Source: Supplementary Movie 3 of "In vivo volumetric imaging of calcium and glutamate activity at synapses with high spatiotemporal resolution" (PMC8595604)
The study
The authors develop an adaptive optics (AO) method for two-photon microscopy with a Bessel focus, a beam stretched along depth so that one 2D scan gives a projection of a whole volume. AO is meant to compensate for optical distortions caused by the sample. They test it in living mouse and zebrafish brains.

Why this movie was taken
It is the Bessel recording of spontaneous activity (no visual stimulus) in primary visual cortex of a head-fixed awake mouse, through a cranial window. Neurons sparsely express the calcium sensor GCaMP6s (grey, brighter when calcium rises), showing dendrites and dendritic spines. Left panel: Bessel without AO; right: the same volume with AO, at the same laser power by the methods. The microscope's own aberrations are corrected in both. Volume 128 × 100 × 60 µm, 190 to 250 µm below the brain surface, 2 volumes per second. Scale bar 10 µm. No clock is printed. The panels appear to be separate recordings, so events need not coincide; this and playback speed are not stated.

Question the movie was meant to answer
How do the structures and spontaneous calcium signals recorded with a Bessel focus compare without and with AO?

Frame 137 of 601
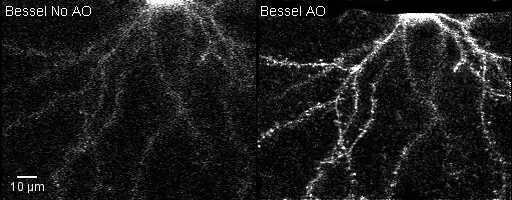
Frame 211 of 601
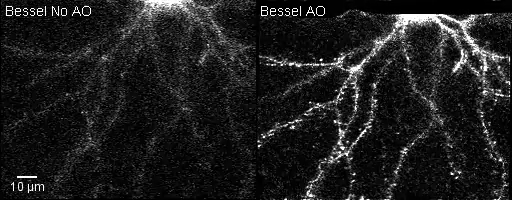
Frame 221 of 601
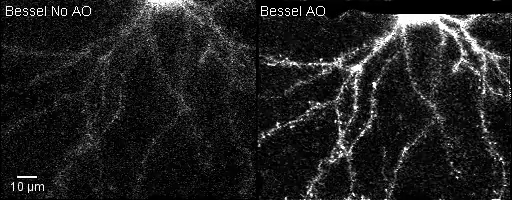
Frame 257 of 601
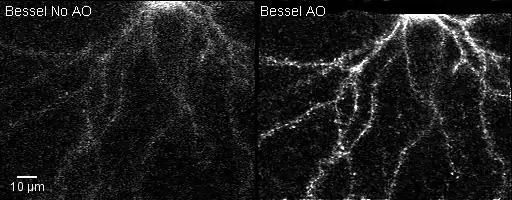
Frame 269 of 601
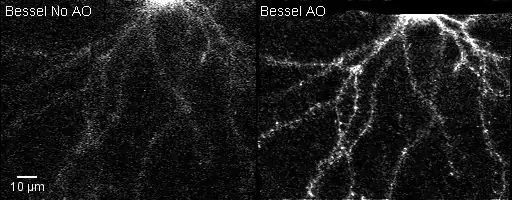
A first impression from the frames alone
One synapse-sized site flares repeatedly while its branch stays dim. Seen: the site brightens near frames 105-111, 297-299, 435-439, 535-537, 565-567 and 597, by my notes up to three to four times its usual level for one to four seconds, with no rise in the adjacent shaft and no visible shift. It is conspicuous at frame 566. Recurrence at a fixed place disfavours noise. Established: active spines can raise calcium without their shaft. Inference: it is an active spine, or a bouton of another cell. One flare comes about 2 s before a shared rise (near frame 541), but the others do not, so no input-output link is shown. It is notable that the clearest local event is in the uncorrected recording.

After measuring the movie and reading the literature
One likely dendritic spine flares repeatedly, nearly alone
In one recording from an awake mouse, a single synapse-sized spot near the tip of a nerve-cell branch brightens about three-fold six times, for one to four seconds, while the branch beside it stays dim, as expected if that one synapse were receiving input.

What could not be tested comes first. No glutamate, presynaptic or voltage signal exists for this site, the spine neck is not resolved, and the one other movie of this volume that I opened, a single plane, misses the branch tip. Synaptic input as the cause is therefore an inference from known biology.

What is seen is solid. In the recording without adaptive optics, one spot near the tip of the central basal branch brightens at a fixed place in 6 of 6 of the listed episodes. It reaches about three times its resting level for roughly one to four seconds. The shaft stays within 4-9% of baseline and lateral shifts are at most 0.6 pixel. None of 500 brightness-matched control points away from the spot flares this often. Isolation is not perfect: two neighbouring dots rise by about a tenth as much, which blur or slight co-activity could explain.

Is it a spine of this neuron? The depth-coded stack in Supplementary Fig. 10c places the dot at the depth of the branch tip. In the AO recording it rises in 3 of 3 cell-wide events, and in the two that are little saturated it stands out as its own peak. Against this, coupling to the cell is weak without AO (3 of 11 event frames). I put a spine at about 80% and a touching bouton of another cell at about 13%.

Two tempting extensions fail. The site is not shown to flare repeatedly in the AO recording, where it ranks only ninth or lower of 151 sites. Nor is it uniquely active without AO: it leads at the strictest threshold, but at a lower one it ties with another site. That site matches spine S3, plotted in the paper's own Supplementary Fig. 10g. The flares do not predict soma events in six onsets (permutation p 0.56 for soma and 0.17 for branches), though six is few.

The phenomenon is ordinary. PMC6821494 shows single-spine activity with quiet soma and dendrite. PMC6946708 measures spontaneous spine events after subtracting the shaft and attributes them to synaptic input. The source paper counts spontaneous events in 140 spines of this same volume. Only this particular unplotted site is new: one more example, from one site in one recording.

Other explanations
(1) Bouton of another labelled cell touching the tip, about 13%. For: neck unresolved, flares independent of this soma, weak coupling without AO (3 of 11 frames). Against: same depth as the tip, separate peak in AO cell-wide events. (2) Small local event shared by a few tip dots rather than one spine, about 5%. For: slight excess at two neighbouring dots. Against: they rise by 5-6 grey levels over mirror positions, the spot by 60; shaft flat. (3) Noise or hot pixels, under 1%: none of 500 matched controls away from the spot flares this often. (4) Motion or focus, about 1%: shifts at most 0.6 px, shaft unchanged; axial motion cannot be measured directly. (5) Flares drive or precede soma firing: not supported. Permutation of the six onsets: soma 1-3 s later p 0.56, branches p 0.17; n = 6, so low power.

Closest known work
Nearest: PMC6821494 (opened at passages): in behaving mice, activity restricted to single spines of L2/3 neurons with soma and dendrite quiet, described as rarer than global events. Same phenomenon; differs in area, task and microscope. PMC6946708 (opened at passages): spontaneous spine transients in awake mouse cortex, shaft signal regressed out and attributed to synaptic input; differs in area and apical spines. PMC8595604 (source, opened): same recording, population counts and four plotted spines. Left as new: only this one unplotted site, 6 flares. Chen 2011 and Chen 2013 seen only as references, not opened.

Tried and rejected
Noise, lateral motion and saturation as causes. Different-depth projection: disfavoured. Flares leading soma events: not supported. Recurrence in the AO recording: four frames with residual z 4.6-5.0 looked like a repeat, but did not stand out against other sites; withdrawn. A clear cell-coupled peak without AO: withdrawn after excluding flare frames. Movie 4: it detects local events elsewhere, but the tip is out of plane. That the clearest local event is in the uncorrected recording does not show that AO hides activity: the paper counts about three times more events with AO.

